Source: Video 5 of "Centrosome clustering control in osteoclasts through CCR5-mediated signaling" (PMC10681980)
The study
The authors compare osteoclasts (multinucleated bone-resorbing cells) grown from bone marrow of wild-type mice and of mice lacking the chemokine receptor Ccr5, and examine their internal organisation and vesicle traffic. Some Ccr5-deficient cells receive an adenovirus carrying constitutively active Rho or Rac, two small GTPases.

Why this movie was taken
It belongs to a label-free vesicle-tracking set with four conditions: wild type, Ccr5-deficient, Ccr5-deficient with active Rho, and Ccr5-deficient with active Rac. From the file order this is probably Ccr5-deficient with active Rho, but no label confirms it. A living mature osteoclast is imaged around its nuclei with external phase contrast (100x oil objective), without staining. Red dots are added by software and mark tracked vesicles; dark spots of selected size and contrast were defined as lysosome-like structures. Single panel. The methods state 10 images per second for 50 s; the file has 300 frames and no clock, so its exact timing is unsure. Scale bar 10 µm.

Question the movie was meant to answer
How do lysosome-like vesicles near the nuclei move in this condition, how far, how fast, and is there any preferred direction?

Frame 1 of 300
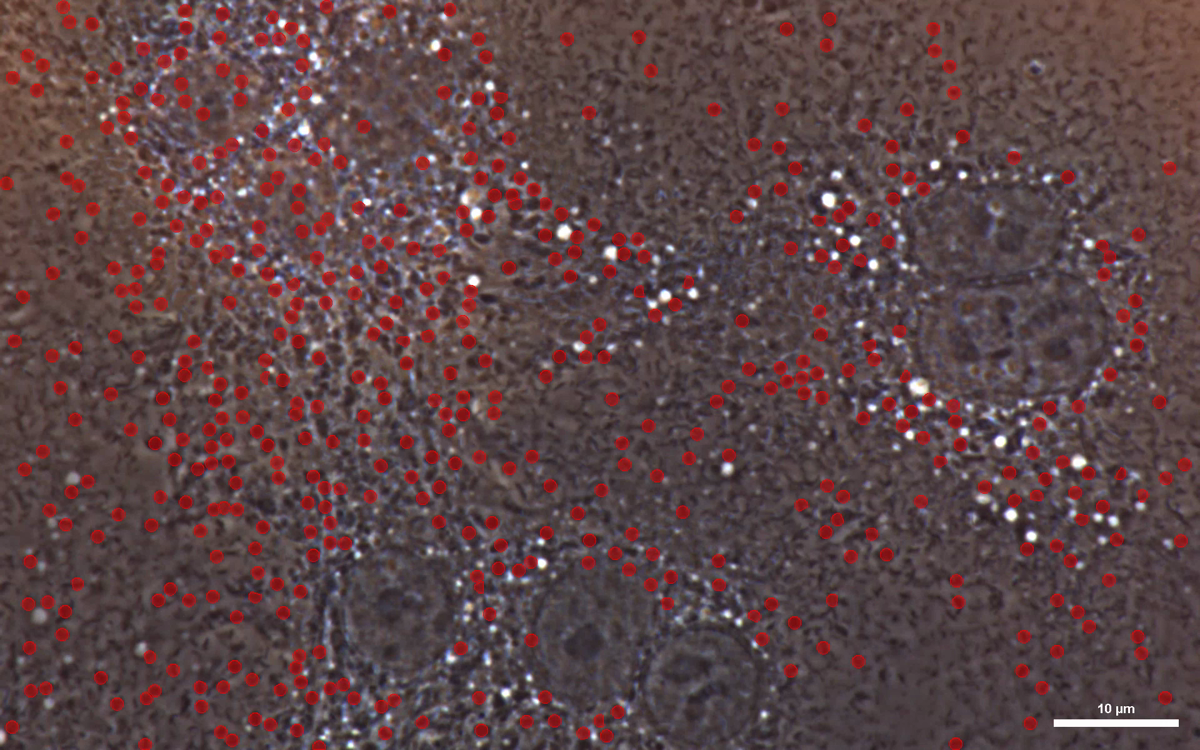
This osteoclast is a giant cell built by fusion of macrophage-lineage precursors, so several nuclei share one cytoplasm: a pair lies on one side, a row of three on another, each with dark nucleolus-like bodies inside. A mature osteoclast resorbs bone by sending acid and proteases such as cathepsin K to its ruffled border in lysosome-related vesicles. In osteoclasts generally, kinesin and dynein carry these along microtubules, while actin, organised by Rho and Rac, anchors or redirects them. The experiment asks whether losing Ccr5 disturbs that traffic and, if this is the active-Rho condition, whether Rho signalling changes it.

At the start, the cell holds a large, unevenly distributed vesicle pool. Tracked, dense lysosome-like spots crowd the granular cytoplasm between the nuclear groups and rim the nuclei, but thin out in the flatter cytoplasm beyond. Bright refractile granules mingle with them, perhaps lipid droplets or vesicles of different density. Some granules line up in a band leading from the crowded region toward the paired nuclei, hinting at cytoskeletal tracks, although filaments cannot be identified without a label. Contrast-based picking may also include short mitochondria. One frame shows where vesicles are, not whether they are moving, so speed and direction remain open.

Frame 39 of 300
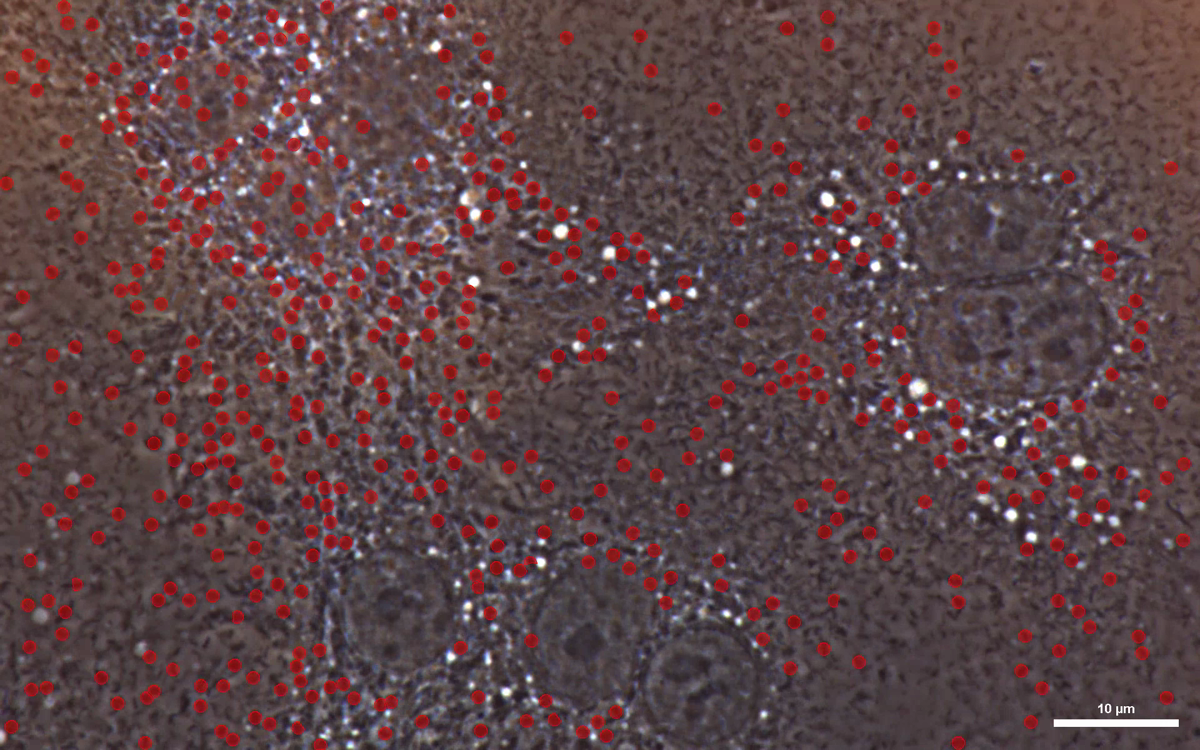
Over these first few seconds, most lysosome-like vesicles stay almost where they were. The nuclei hold position, and nearly all tracked vesicles shift by less than about 0.3 µm, typically under 0.1 µm, in mixed directions. Two things stand out. A vesicle in a short side row of granules below the main band moves about 0.5 µm toward the crowded cytoplasm, most of it in well under a second. In the band itself, the large refractile granule nearest the crowded cytoplasm slides about 0.3 µm the same way. No shared flow toward or away from the nuclei appears.

In other cells, motor-driven runs often reach about 0.5–1 µm per second, so a sustained run here would have carried a vesicle several micrometres. The vesicles are therefore probably held back, either tethered to cytoskeleton or endoplasmic reticulum, as some endolysosomes are elsewhere [PMC8316374], or crowded by neighbouring organelles, with motors idle or pulling in opposition. Active Rho could favour this by strengthening actin and myosin contractility, but that is a guess without the other conditions. Brief back-and-forth runs, or fast vesicles the tracker missed, remain possible. The aligned band has not yet proved to be a transport route.

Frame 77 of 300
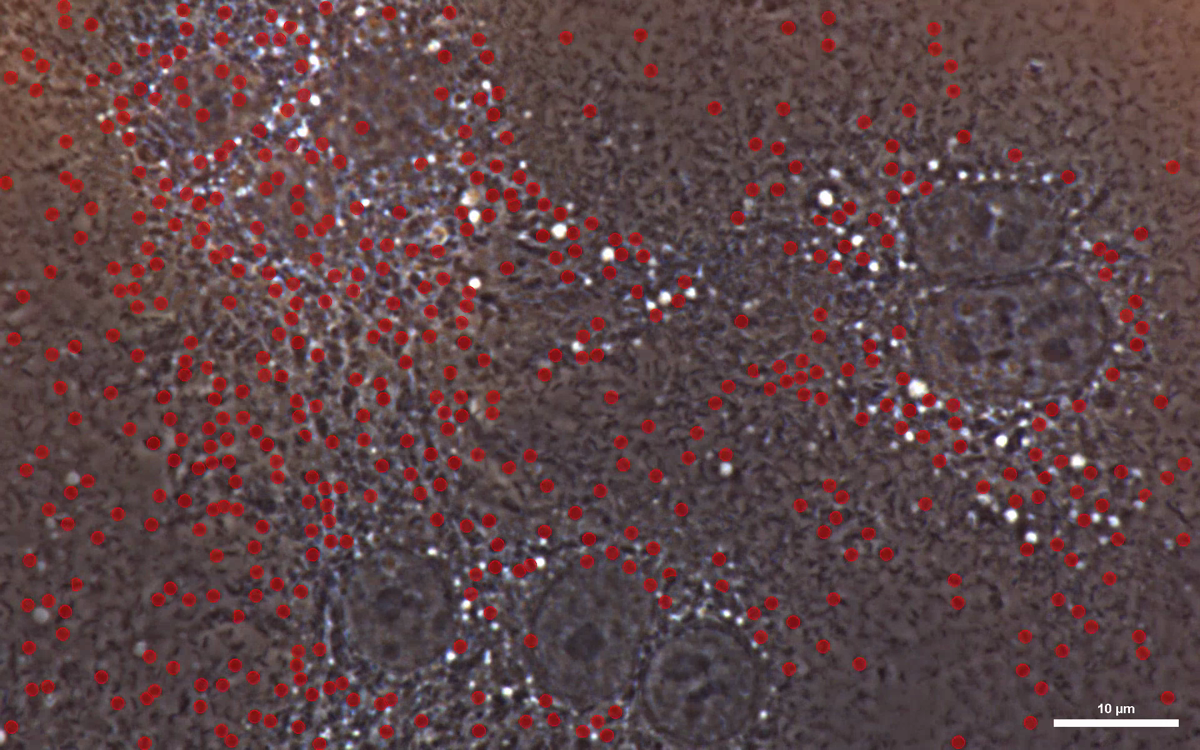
The lysosome-like vesicles stay slow, and the clearest movement belongs to an organelle that carries no tracking mark. A small refractile granule beside the end nucleus of the row of three sets off about midway through the interval. It slides roughly 0.7 µm along the nuclear edge toward the gap beside the middle nucleus, dimming as it goes and still moving at the end. At the stated frame rate this is about 0.3 µm per second, within reach of a motor on a cytoskeletal track, although dragging by a moving filament or membrane would look similar. Its neighbours do not travel with it, so cell drift cannot explain it.

Around both nuclear groups and in the crowded cytoplasm, tracked vesicles keep almost the same arrangement, nearly all ending within about 0.3 µm of where they began. One mark between two nuclei of the row appears to leap 0.9 µm, but it does so between consecutive frames while the organelles around it stay put, so the tracker has probably switched targets. Freely diffusing in a watery fluid, a vesicle this small would spread several micrometres over these seconds, so tethering or dense packing probably slows it. No common direction has emerged, and slow movement alone does not implicate Rho.

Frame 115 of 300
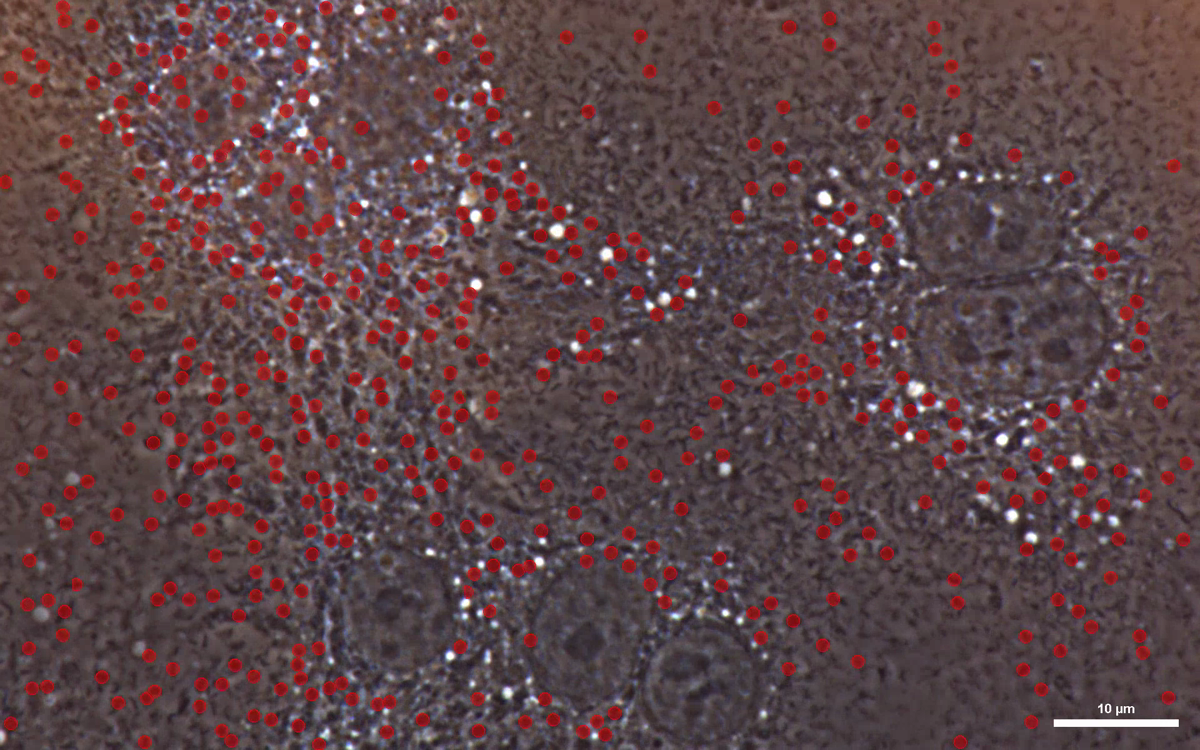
Most vesicles are slowed rather than caged: their spread from the starting positions keeps growing. The typical displacement from the first frame has risen from about 0.08 µm to 0.13 and now 0.16 µm, although each interval on its own shows only 0.1 µm or so. Once the slow movement of the local cytoplasm is removed, the mean squared displacement grows in proportion to time, as in a random walk, and does not level off as it would inside a fixed cage. The effective diffusion is just under 0.001 µm² per second at the stated frame rate, roughly a thousandfold slower than expected in water. Crowding and weak, changing tethers would give this. In other cells, actin and microtubule traps that themselves move also carry endosomes about at random [PMC10939199].

The small refractile granule beside the end nucleus of the row finishes its slide, about 0.5 µm in the first second of the interval and then only a little more. Its whole trip is about 1.2 µm in 3 s, a short pull rather than long-distance transport. The largest shift among the tracked vesicles, about 0.4 µm, is beside the paired nuclei. In the granule band the nearest large granule slips another 0.2 µm toward the crowded cytoplasm.

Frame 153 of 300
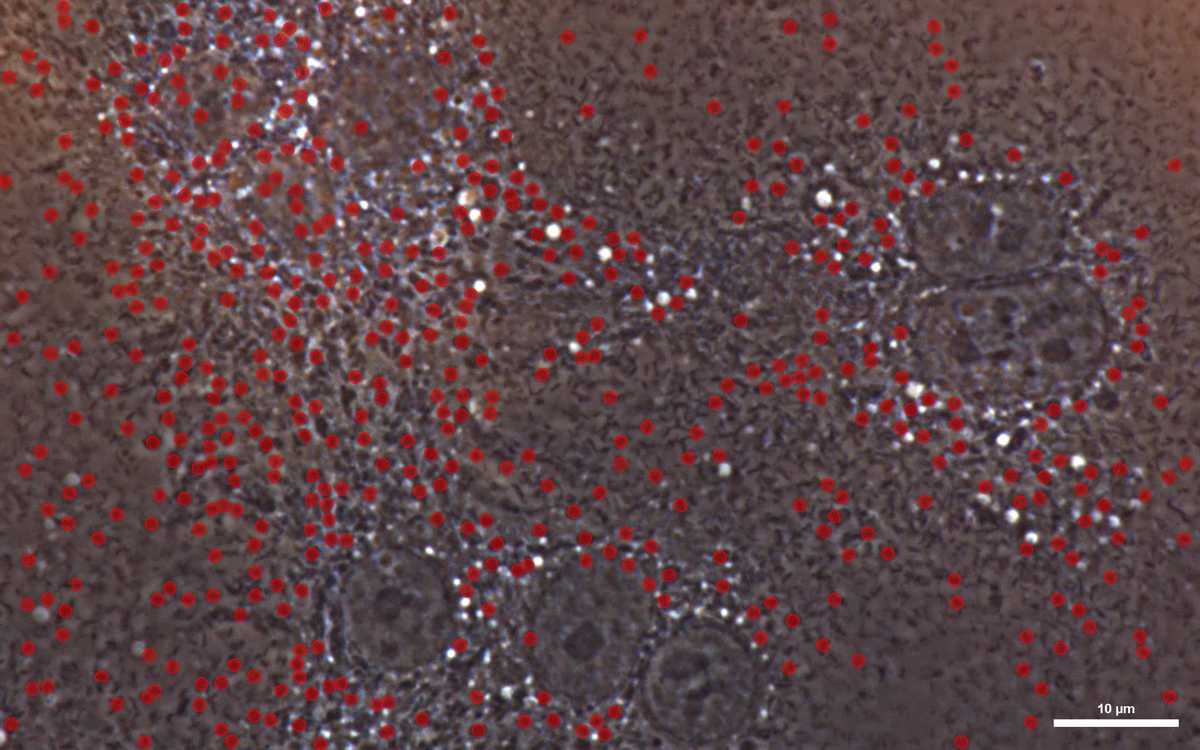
The lysosome-like vesicles keep wandering slowly, while the cytoplasm around them is deformed locally. Where the granule band meets the crowded cytoplasm, the nearest large refractile granule shifts about 0.3 µm toward the crowded region, continuing its earlier slide, and a tracked vesicle at that margin moves about 0.5 µm the same way. Another refractile granule, a few micrometres away on the edge of that region, shifts about 0.3 µm roughly the opposite way. The opposing movements rule out simple cell drift. They average roughly 0.1 µm per second if the stated frame rate holds, which is slow for a motor-driven run.

In the cytoplasm between the crowded region and the row of three, one tracked vesicle that had been still now starts a slow, steady move of about 0.35 µm toward the row. Slow actomyosin strain or gentle pulling by opposed motors could move organelles in these ways, but without labels neither can be singled out. Elsewhere, including around both nuclear groups, most vesicles keep their neighbours and no shared direction appears. Halfway through the recording there is still no long-distance transport.

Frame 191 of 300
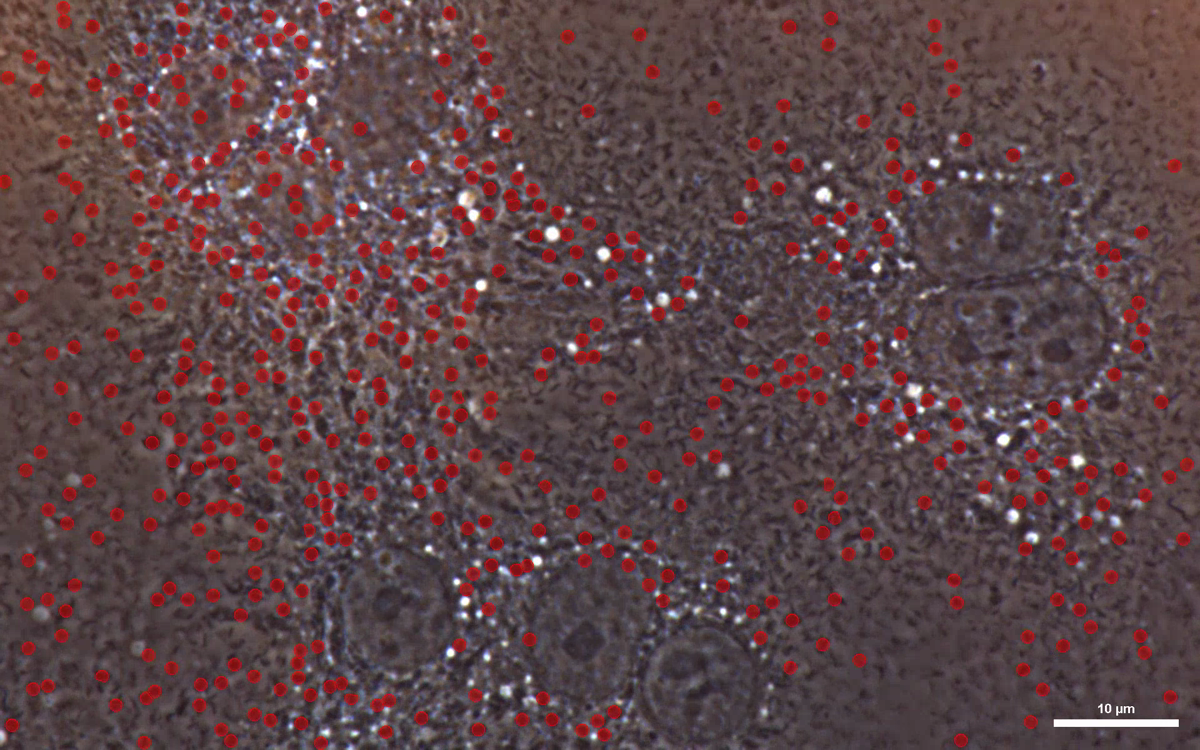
The slow deformation of the cytoplasm continues, and the vesicles still move by small steps. The second large granule of the band slides about 0.1 µm toward the crowded cytoplasm, the same pace as in every earlier interval, while the one nearest that region turns and shifts about 0.25 µm sideways. The granule on the opposite edge slows to about 0.1 µm but does not return. Such persistence, without springing back, suggests that the cytoplasm yields and flows under a lasting load; actomyosin tension is one possible source, not identified here.

Most lysosome-like vesicles keep their neighbours around both nuclear groups. The larger net shifts, about 0.3–0.5 µm, include one in the crowded cytoplasm, one in the cluster beside the paired nuclei and one in the flat cytoplasm between the groups. The vesicle heading from the crowded side toward the row of three adds another 0.3 µm in the same direction, at under 0.1 µm per second. In the last second, an unmarked dark vesicle beside the end nucleus of the row also begins to slide. No direction toward or away from the nuclei is shared by the vesicles as a whole; whether active Rho matters needs the other conditions.

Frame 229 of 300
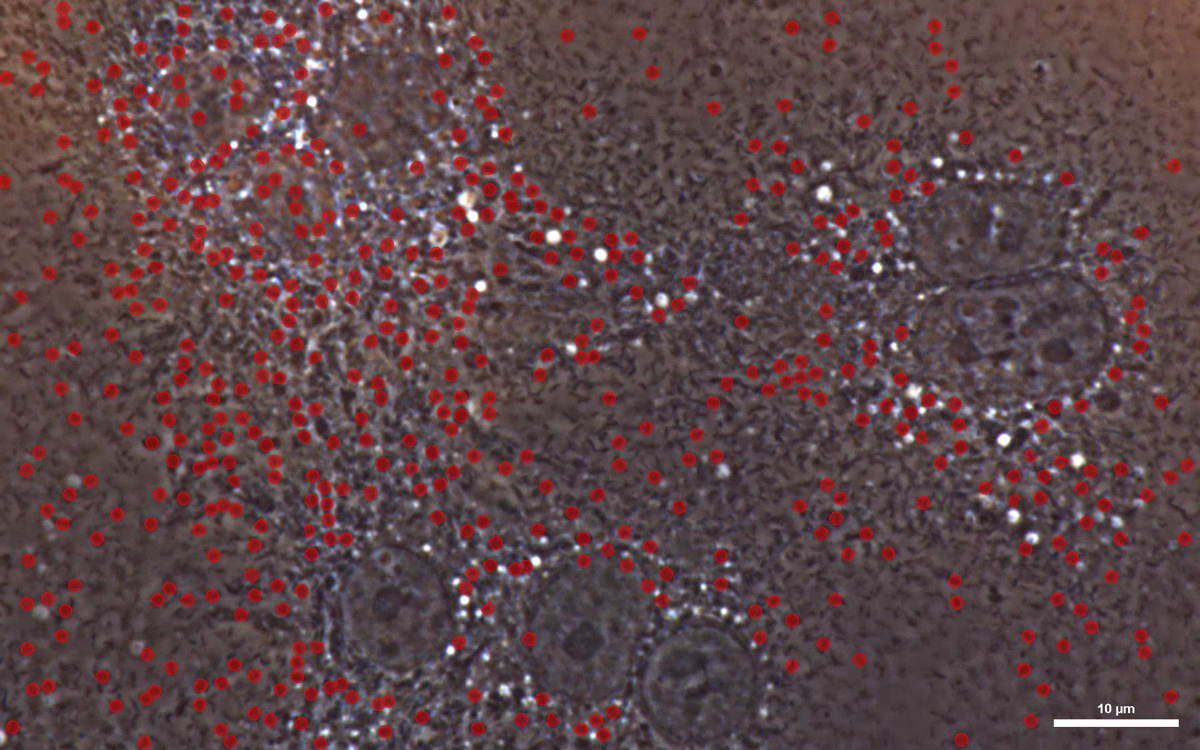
A dark, rounded vesicle beside the end nucleus of the row of three makes one of the clearest directed moves so far. It slides about 0.9 µm in this interval, and about 1.2 µm in just over 3 s counting its start, along the nuclear edge toward the gap beside the middle nucleus. That is almost the same short path, in the same direction and at the same 0.4 µm per second, as the refractile granule took earlier. Two organelles sharing a route suggests a cytoskeletal track or a strand being drawn along the nucleus there, probably worked by motors, though no filament is visible. The vesicle carries no tracking mark, so the marked set does not record this traffic.

Elsewhere the marked lysosome-like vesicles behave as before: nearly all net shifts are under about 0.3 µm, in mixed directions, and none begins a long run. The second large granule of the band slides a little faster toward the crowded region, about 0.25 µm, and a small refractile granule just off the band moves about 0.35 µm the same way, so the creep goes on. There is still no overall direction relative to the nuclei, and nothing here isolates a Rho effect.

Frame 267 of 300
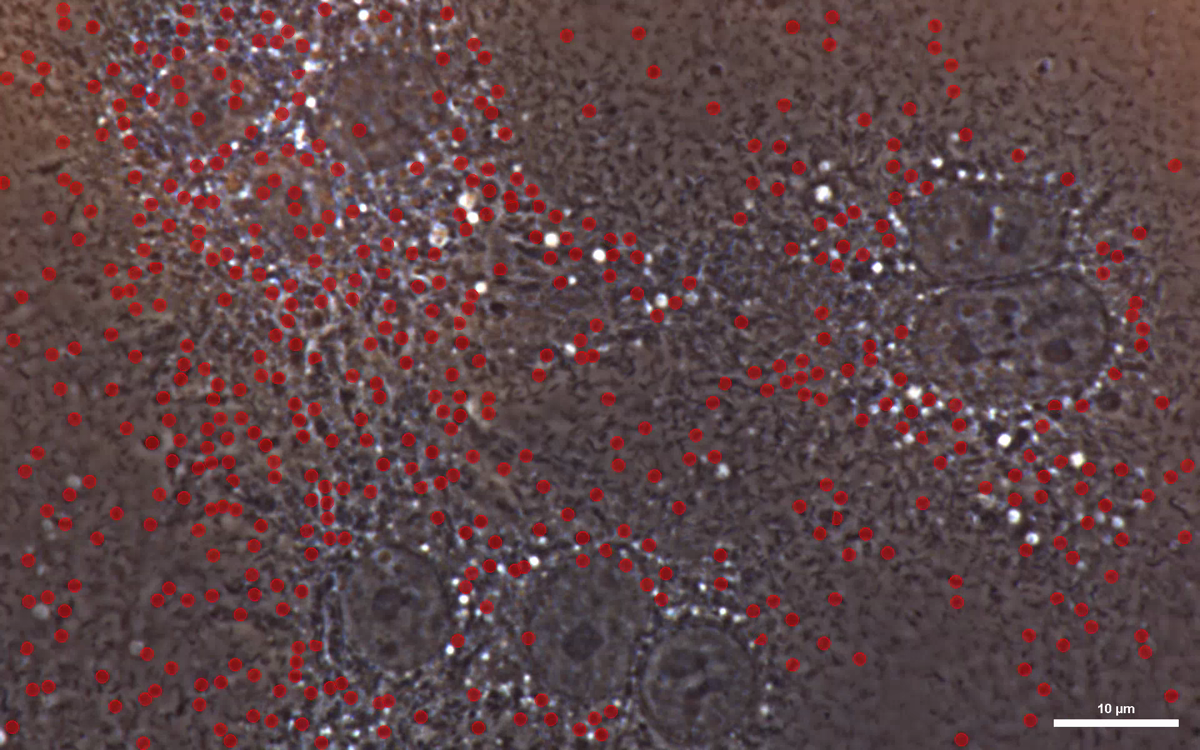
Beside the granule band, two organelles travel together toward the crowded cytoplasm. A tracked vesicle just off the band moves about 0.7 µm, and a small refractile granule next to it moves about 0.9 µm in the same direction, while the large band granules nearby shift only 0.1–0.25 µm. They move gradually, at roughly 0.2–0.3 µm per second at the stated rate, which is several times faster than the band's creep. The movement runs along fine streaks in the cytoplasm, so a shared track or a small patch of cytoplasm pulled as a unit would both fit; it is still not a long run.

Close by, a dark body roughly 1 µm across, faint at the start of the interval, gradually gains contrast without moving sideways. It probably rose or sank into focus, though fusion or swelling of smaller vesicles is possible. It carries no tracking mark, so the tracked set can miss vesicles that appear late or move vertically.

The vesicle heading from the crowded side toward the row of three moves on by about 0.3 µm. Around both nuclear groups, most vesicles keep their neighbours and show no shared direction. One local pull toward the crowded region does not establish polarised traffic, or a Rho effect.

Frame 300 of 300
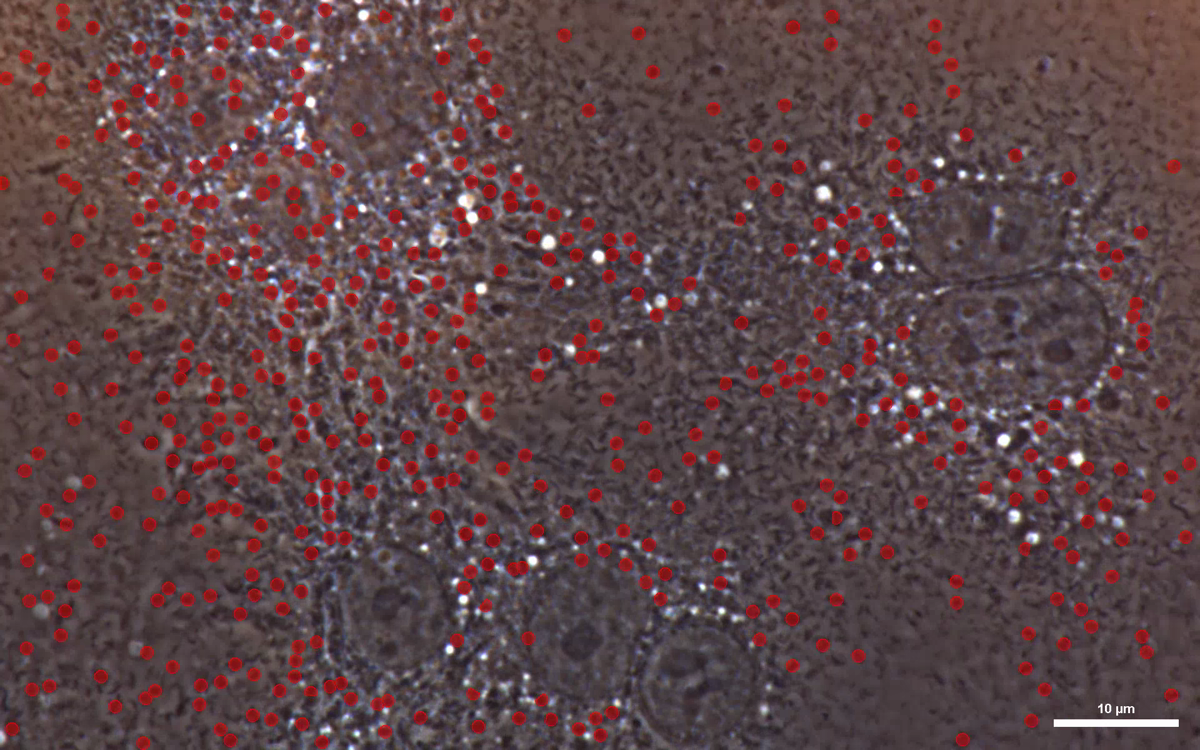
The lysosome-like vesicles end the recording near their starting neighbours, but not quite where they began. Most tracked vesicles shift by no more than about 0.2–0.3 µm in this last interval. The vesicle beside the band and its small refractile companion slow down, each adding about 0.25 µm toward the crowded cytoplasm. The nearest large band granule moves about 0.3 µm the same way, and the dark vesicle beside the end nucleus of the row slips on by about 0.5 µm.

Over the whole recording the typical net displacement is about 0.35 µm; three quarters of the tracked vesicles stay below 0.5 µm, only a few exceed 1 µm, and none makes a long run. Part of this is shared: the row of nuclei itself has crept about 0.3–0.4 µm toward the crowded cytoplasm, whose vesicles drift toward the row, while the paired nuclei move about 0.2 µm the other way. Dense packing, changing tethers or balanced motors could each keep the vesicles slow. Resorption depends on delivery to the ruffled border, but this view cannot show whether delivery is impaired: fast or vertically moving vesicles may go unmarked. Several wild-type and untreated Ccr5-deficient cells would be needed to show whether active Rho, if present, changes this behaviour.

